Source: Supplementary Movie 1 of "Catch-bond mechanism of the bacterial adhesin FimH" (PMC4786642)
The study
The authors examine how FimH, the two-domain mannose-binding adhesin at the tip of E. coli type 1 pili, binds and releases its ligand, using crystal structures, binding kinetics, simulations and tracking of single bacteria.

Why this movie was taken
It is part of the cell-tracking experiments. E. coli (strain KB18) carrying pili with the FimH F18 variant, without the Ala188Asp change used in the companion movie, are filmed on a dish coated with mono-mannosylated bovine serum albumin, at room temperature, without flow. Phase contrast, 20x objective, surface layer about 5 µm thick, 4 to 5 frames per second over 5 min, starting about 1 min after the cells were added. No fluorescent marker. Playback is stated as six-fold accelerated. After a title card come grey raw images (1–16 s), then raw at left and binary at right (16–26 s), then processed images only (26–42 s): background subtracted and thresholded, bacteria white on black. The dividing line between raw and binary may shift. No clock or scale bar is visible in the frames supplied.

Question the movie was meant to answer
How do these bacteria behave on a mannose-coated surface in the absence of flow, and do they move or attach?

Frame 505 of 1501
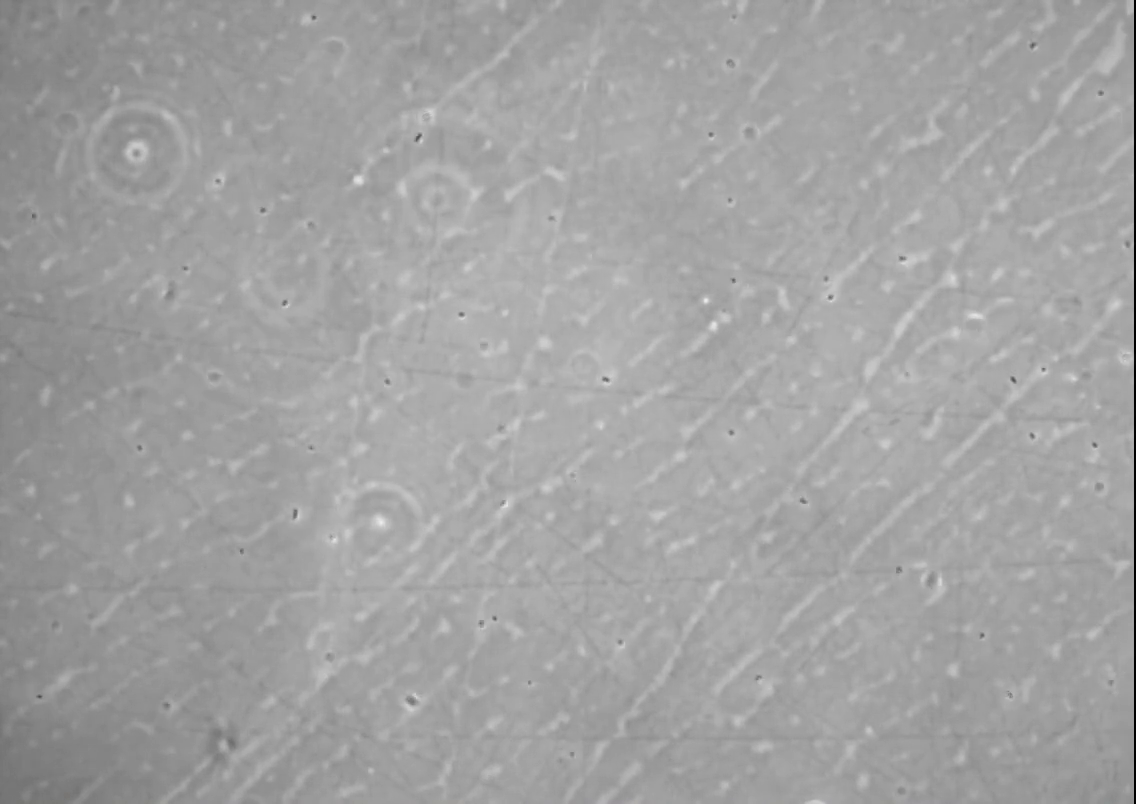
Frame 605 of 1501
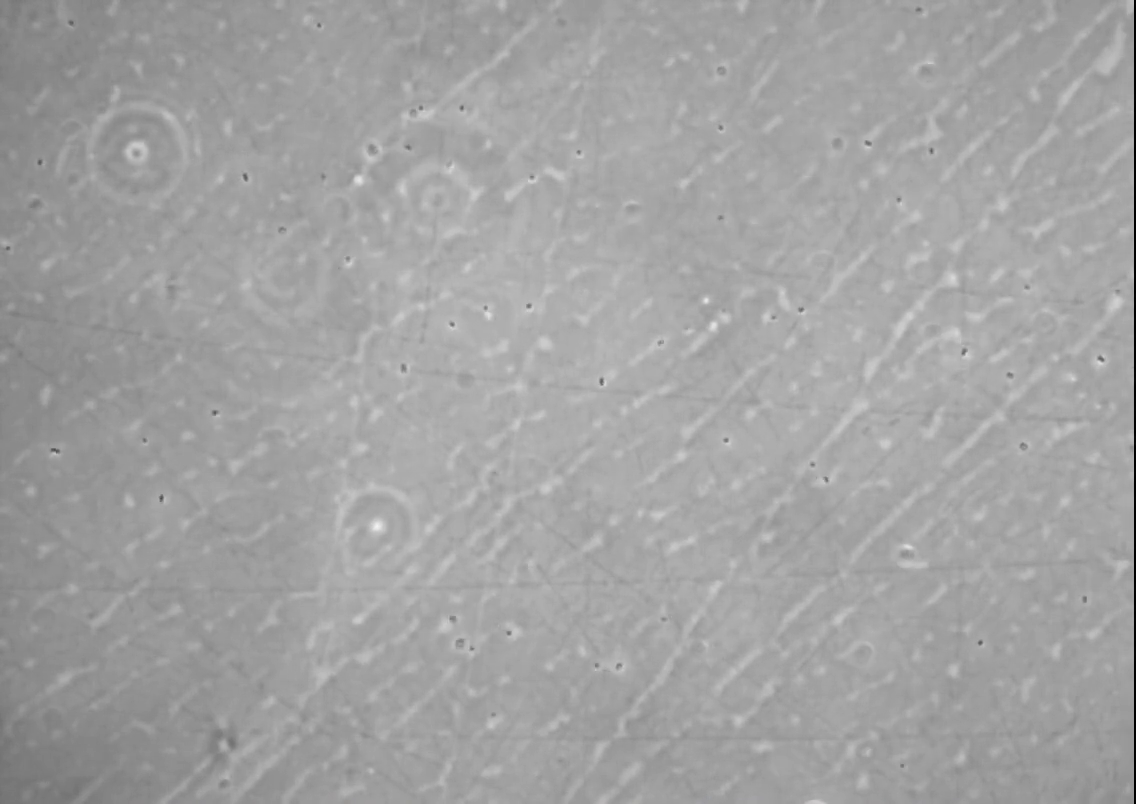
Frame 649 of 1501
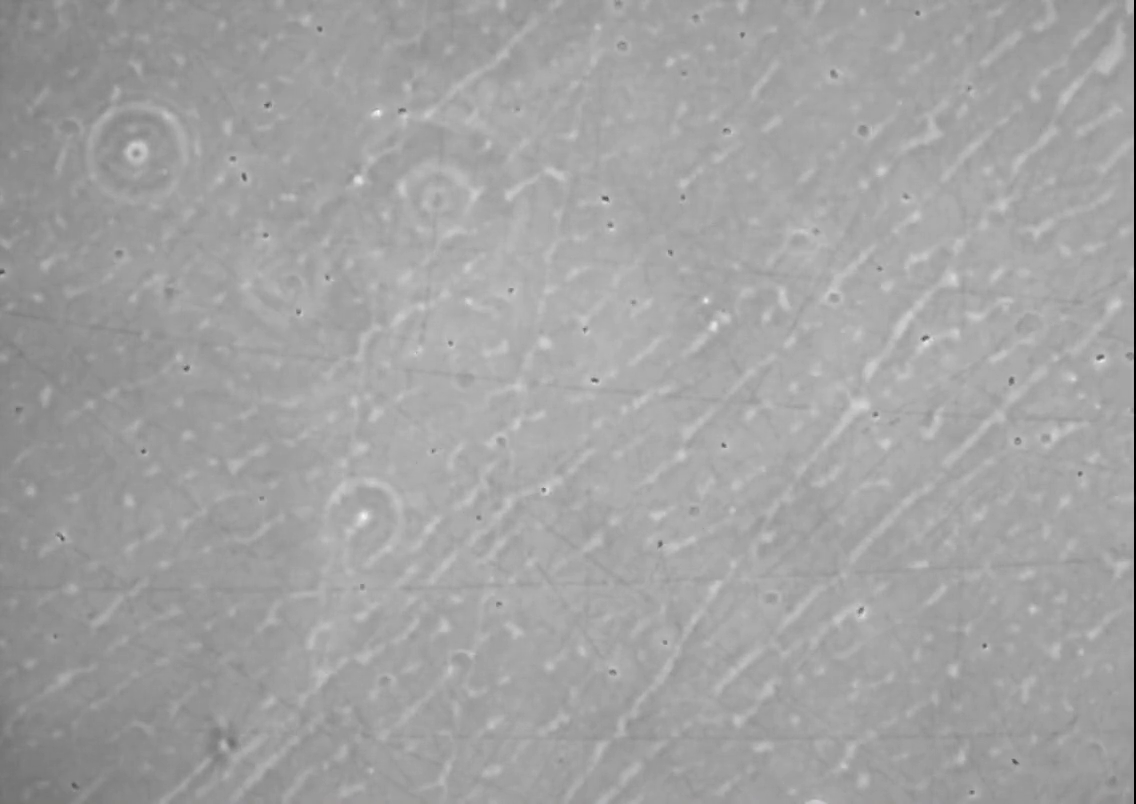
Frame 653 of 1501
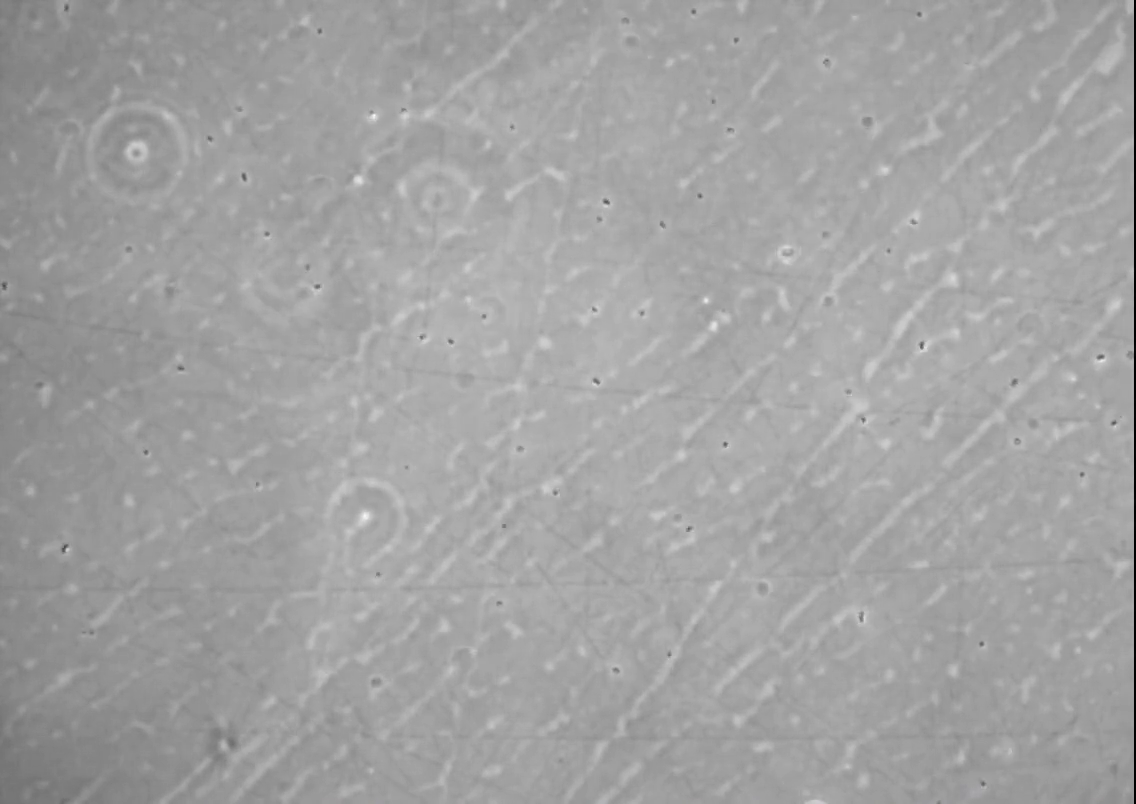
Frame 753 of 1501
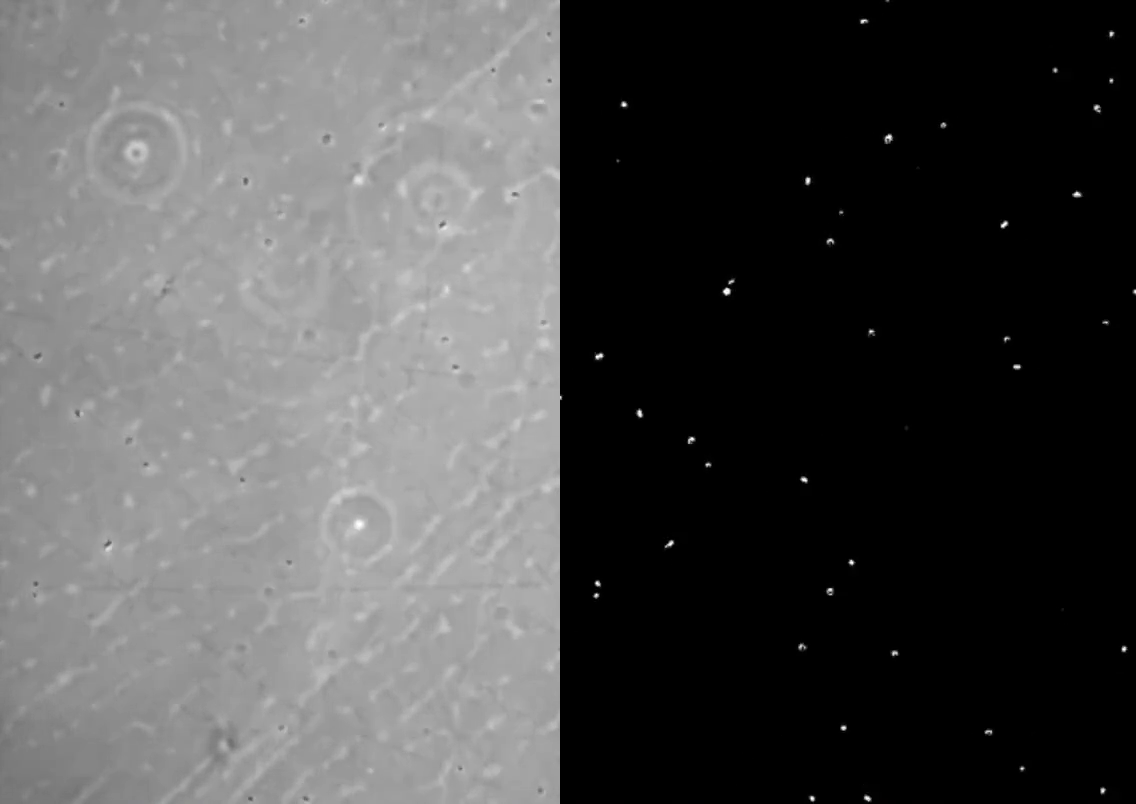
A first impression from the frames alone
A motile cell is captured, pivots in place for about 50 s, then swims away in the same plane. Seen: this cell holds one site to within a fraction of a body length while neighbours exchange. The notes add the slowing on arrival, the repeated turning and the in-focus departure. Known: FimH bonds are expected to be short-lived without load and strengthened by pull. Inference: a swimming cell could supply its own load through flagellar thrust, yet here thrust did not produce permanent arrest. The full capture-hold-escape cycle gives a single-cell dwell time, which occupancy averages hide. Nonspecific sticking is not excluded.

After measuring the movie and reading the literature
A swimming bacterium sticks, pivots, then leaves
One E. coli cell on a mannose-coated dish stayed at one anchor point for about a minute, swivelling with a ten-second pause before leaving; the paper already measures such temporary captures but does not describe the swivelling or the pause.

First, what cannot be tested: with no BSA-only or soluble-mannoside movie, no paralysed-flagella cells and no force readout, the pixels cannot say that FimH holds this cell, that swimming loads the bond, or why it let go.

What is seen is one cell. It occupies one spot in every sampled frame from 529 to 808 and is gone at 811; the spot is empty before and after. The hold lasted roughly 56-71 s, somewhat longer than the first reader's 50 s. A dark swimmer near the site at 811 is probably the same cell, but neither arrival nor exit could be tracked continuously.

The hold is a true anchor: squared displacement is flat out to the longest lags measured, whereas 19 other measurable slow-downs in the same region drift more. The cell pivots off-centre, its body axis tending to lie along the radius. This held in split halves and under a search over centres, although it weakens when only very elongated views are used, and an earlier run failed because its background contained the cell. Among 16 testable dwells only this cell passes correction. For 17 samples, about ten seconds, it stopped turning, then resumed. The end of that pause coincides with a video edit; other cells move normally across it, so an artefact is unlikely but not excluded. In Movie 2, two of five sites inspected show a related change between locked and pivoting.

I make no claim that such holds are rare in this movie or commoner in Movie 2. My dwell counts mix slow cells, marks and attachments, and the binary section contains other long dwells.

The source paper already has the capture-hold-escape cycle: a transient-attachment class in Fig. 6b, an example speed trace in Supplementary Fig. 6f, and 251 dwell times with mean 6.9 s and a tail past 60 s in Supplementary Fig. 7d. It also ran the mannoside and BSA controls, so the suggestion that single-cell dwell times were hidden is wrong. Those controls make FimH the likely bond, by inference from populations.

What is left over is orientation: pivoting and a reversible lock inside the paper's 'attached' class. The nearest other paper opened describes multiple reversible tethers in cocci (PMC5491521). With one cell here and two by eye in the companion, this is a small addition of unproven cause.

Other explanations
Different cells in turn: about 3%; occupancy is unbroken and passers at 694-697 and 733 are resolved. A swap between sampled frames at arrival (526-529) is possible.
Debris or background: excluded, site empty before and after.
Nonspecific sticking to plastic or BSA: about 20-25%; no control movie.
Hovering or circling near the surface without a tether: about 3%; squared displacement is flat to lag 30 and other slow cells drift.
Lock as a codec or edit artefact: about 5%. For the artefact: it ends within 3 frames of the raw-to-split edit at 655, where exact pixel repetition falls from about 0.67 to 0.35. Against: other cells' displacement across the edit is in range (15.7 px, typical 12), and cells pass nearby during the lock.
Motor pause instead of extra contact: about 30%.
Release by collision: open; a defocused cell is adjacent at 802-808, though earlier neighbours did not free it.

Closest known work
PMC4786642 (opened, source): nearest; same swim-attach-swim cycle, dwell times and mannoside/BSA controls. Left over: body orientation, pivoting and the reversible lock.
PMC5491521 (opened by passages): bacteria held by multiple reversible tethers, with confined motion around an equilibrium position. Differs: its confined-motion analysis uses cocci on glass at nanometre scale with irreversible adhesion and no escape.
PMC3091844 (search result only, a check, not opened): fimbrial tip as force sensor.
Papers on pivoting adherent E. coli and FimH weak rolling are recalled from memory only; the two ids tried were not in the open collection, so prior reports of pivot-lock switching cannot be ruled out.

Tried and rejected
Measurements against my reading or found faulty:
(1) Rarity. In the left half at 508-835, 1 of 34 complete dwells exceeded 40 samples, but in the later binary section of the same movie 8 of 157 complete dwells reached 40-60 samples (none above 60), plus 3 cut-off ones. Most measurable dwells drift, so they are slow cells near a site, not proven attachments. No rarity claim is kept.
(2) 'Longer holds in Movie 2' is not supported by complete raw dwells: 0 of 13 reached 40 samples; 8 of 17 cut-off ones did. Its binary section had 26 of 86, but marks contaminate such counts. The claim is dropped from the pixels; the paper reports it.
(3) Radial-alignment test gave p=0.41 for this cell in a check. That run used an 80th-percentile background although the cell fills about 85% of frames, and included the lock. With clean background it returns, but it weakens under strict elongation. Within the lock the test is uninformative (p 0.83-0.94).
(4) Automatic pivot-lock search: 1 of 2 distinct Movie 1 hits was an empty site; in Movie 2 (490,134) was a background mark. Counts discarded.
(5) Panel-offset correlation failed. One control dwell, (341,508), gave no detections and 4 lacked enough elongated views.

